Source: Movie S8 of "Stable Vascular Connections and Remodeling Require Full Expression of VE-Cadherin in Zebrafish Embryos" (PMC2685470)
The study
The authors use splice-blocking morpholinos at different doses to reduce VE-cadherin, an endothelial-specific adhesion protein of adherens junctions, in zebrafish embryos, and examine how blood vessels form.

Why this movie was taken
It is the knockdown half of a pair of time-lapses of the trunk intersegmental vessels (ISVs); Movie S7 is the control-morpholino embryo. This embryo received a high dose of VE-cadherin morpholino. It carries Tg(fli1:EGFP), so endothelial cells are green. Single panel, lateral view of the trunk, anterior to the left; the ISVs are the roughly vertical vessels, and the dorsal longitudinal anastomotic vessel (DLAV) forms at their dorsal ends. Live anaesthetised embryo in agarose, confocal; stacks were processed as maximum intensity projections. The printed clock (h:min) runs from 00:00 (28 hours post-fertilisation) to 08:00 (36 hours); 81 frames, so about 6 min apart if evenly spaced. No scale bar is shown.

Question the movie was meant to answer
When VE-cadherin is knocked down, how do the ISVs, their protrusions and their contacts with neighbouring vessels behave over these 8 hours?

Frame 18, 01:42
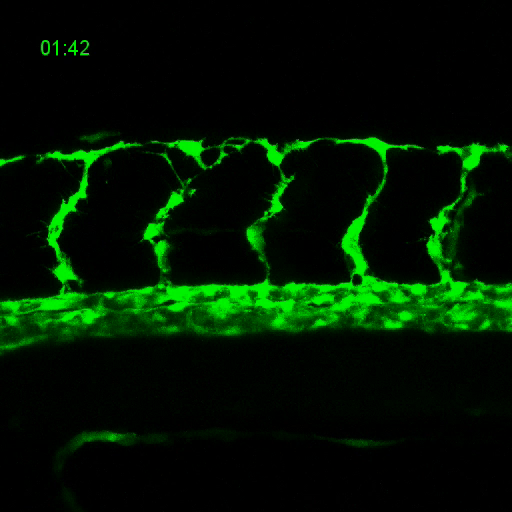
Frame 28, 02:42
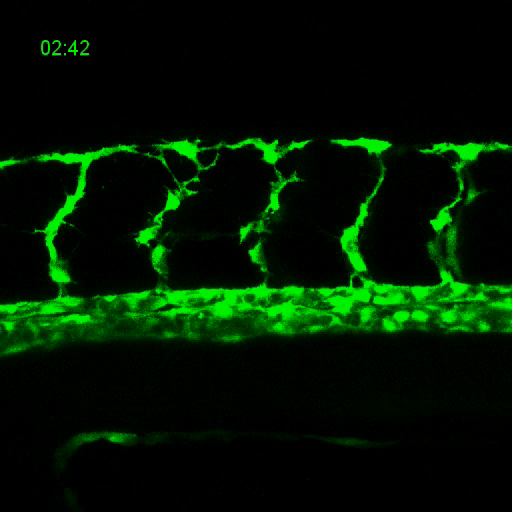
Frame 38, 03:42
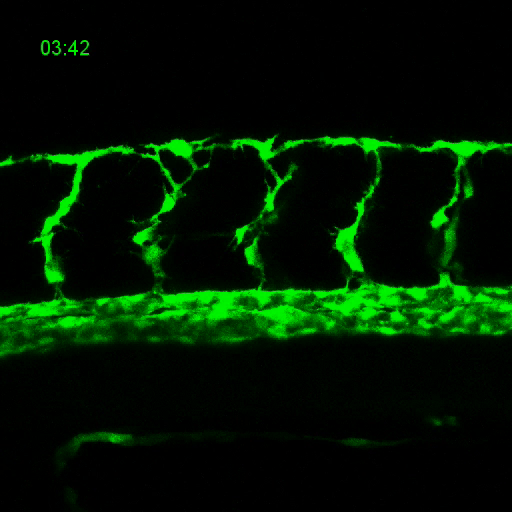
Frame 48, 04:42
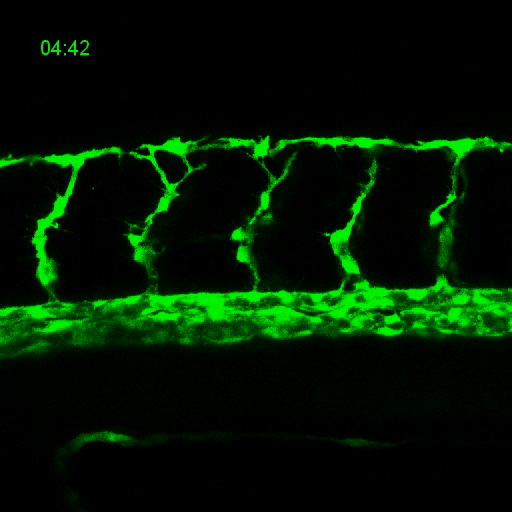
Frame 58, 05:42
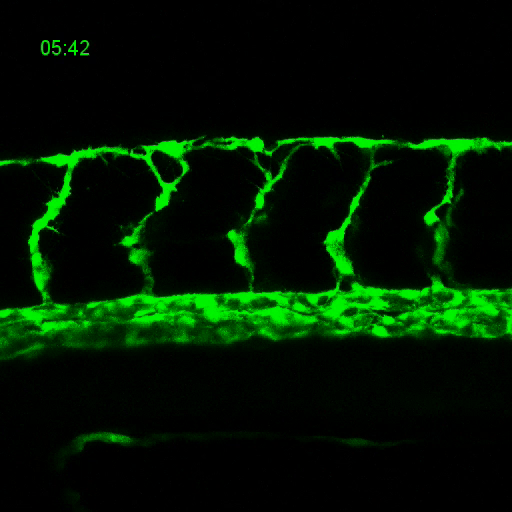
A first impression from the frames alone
Regaining a contact at one end is followed by thinning or loss at the other end. Seen: the fourth ISV's dorsal daughters rejoin the third ISV by about 03:24-03:42, then part or nearly part from their own stalk at about 04:00-04:30. In the second ISV, the roof arms thicken at about 03:42-05:42 while the link below the upper cell thins to a thread by about 05:12-05:42. Inference: cells in the chain may share a fixed tension, so a repaired contact shifts load to the next weakest junction and the break moves along the vessel instead of healing. This is more specific than contacts simply being weak. There are only two cases, and timing alone does not show cause.

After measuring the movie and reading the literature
Dividing cell explains one contact loss and regain
In one VE-cadherin-depleted fish, a vessel cell that lost and regained contact with a neighbour was a cell that rounded up, almost certainly divided, and spread again, and nothing measured shows that this repair pulled the vessel apart further down.

The load-transfer idea did not pass the test available here, and the tests that would decide it (laser cutting, a tension or junction reporter, more embryos) cannot be run on these files.

What the first reader saw is partly there. In ISV4 the roof contact to ISV3 returns over frames 34-38, and the neck to the stalk dips to about 26 at frames 41-43, then recovers to 67 by frame 51. A diffuse link remains throughout, so this is not a clean break, and part of the neck may lie outside the imaged depth. In ISV2 the arms thicken while the mid link thins, but over the same frames, and the link partly recovers. The gain-then-dip order thus holds in 1 of 2 vessels. Loss did not follow gain in ISV4 (p=0.53-0.71); ISV2 gave p=0.048 uncorrected, with the reversed order scoring better.

The loss that set up this repair has a plainer cause. The ISV4 roof cell shrinks from 90 to 20 px wide, shows two lobes at frame 26, and spreads again to 71 px by frame 32. This is almost certainly a division, though no nuclear marker proves it. Its contact to ISV3 and its neck weaken together as it rounds. Its contact to ISV5 had already gone by frame 13, so division does not explain that loss.

In the control movie one roof cell probably divides and keeps 2 of 2 roof links. Its neck stays bright during rounding, then thins to a thread at frames 34-35 and returns at once. A stalk cell nearby also looks two-lobed at frames 33-34, so the roof cell may not be the cause. The control still shows that brief neck thinning needs neither VE-cadherin loss nor a new roof contact.

The paper reports touching and detaching, and Figure 7B marks two detachments at 3:00 that by position flank ISV4. One of the two coincides with the division, which falls between the panels shown; the other fits the authors' view of weak contacts. Endothelial division in these vessels is known, as is tip/stalk dissociation in ve-cadherin mutants.

What is left as new is small: one published detachment example is probably a dividing cell. Whether reduced VE-cadherin makes cells drop contacts during division rests on one morphant cell and one control cell, and needs many labelled divisions to test.

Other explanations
1) Fixed shared tension moves the break (first reader), about 8%. For: in ISV4 the roof gain precedes the neck dip; in ISV2 arms and link change oppositely (p=0.048, uncorrected). Against: in ISV4 roof 3-4 and neck fell together at rounding; no lag association in ISV4; ISV2 is simultaneous and reversed order scores better; the ISV4 neck recovered by frame 51 with both roofs joined. Two vessels cannot exclude it. 2) Weak contacts that touch and part (authors), about 40% as a contributor: the 4-5 contact touched and parted at frames 9-13, over an hour before the division. 3) ISV4 neck partly out of depth or projection, about 35% for the second dip: the remaining link is broad and fuzzy; its sharp peak (109-113 at frame 38) is lost and later returns. 4) In the control, the neck thinning may come from a stalk cell that looks rounded and two-lobed at frames 33-34, not from the roof cell, about 50%; this weakens any 'neck thinning follows roof-cell division' rule. 5) Death of the ISV4 roof cell: rejected, since two lobes re-spread to a larger area. Contributors overlap, so figures do not sum to 100%.

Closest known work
Nearest: PMC4610218 (opened, passages), endothelial mitosis in normal zebrafish ISVs and DLAV: rounding, cytoplasmic bridge, new junction. Same division behaviour; there filopodia hardly changed in dividing tip cells, unlike the arm withdrawal here; the passages seen do not treat VE-cadherin loss. PMC2685470 (opened, source): same contact loss and regain, read as weak junctions. PMC6119192 (opened, passages): ve-cadherin mutants show tip/stalk dissociation and junction gaps; covers a weak neck, not its timing. PMC8380458 (opened, passages): rasip1 mutants, stalk cells detach at contacts proposed to resist force; other gene, loss at the aorta. PMC5680264 (opened, passages): VE-cadherin tension sensor; passages found gave no ISV load-transfer result. Left as new: only that one published detachment example in this movie coincides with a division.

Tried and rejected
Corrected on review: my first draft said both ISV4 roof contacts and the neck fell together at division; a check shows roof 4-5 was already lost (6 at frame 13, 14 at frame 19). The draft also let the control neck dip follow the roof-cell division too readily; that neck did not dim during rounding. First neck measurement used unregistered frames and missed rows 150-158; replaced. Whole-stalk minima: ISV1 leaves the window late in S8 and links are mixed, so used only to find the control event. Lag p-values are exploratory: 81 autocorrelated frames, two vessels, six tests on real series, no correction. ISV5 roof cell: no clear two-lobed stage, not counted as a division. General bleaching rejected. One search on VE-cadherin and contact loss at mitosis found no direct match, a limited search. Not possible here: more morphant embryos, nuclear or junction labels, laser cutting, original z-stacks.

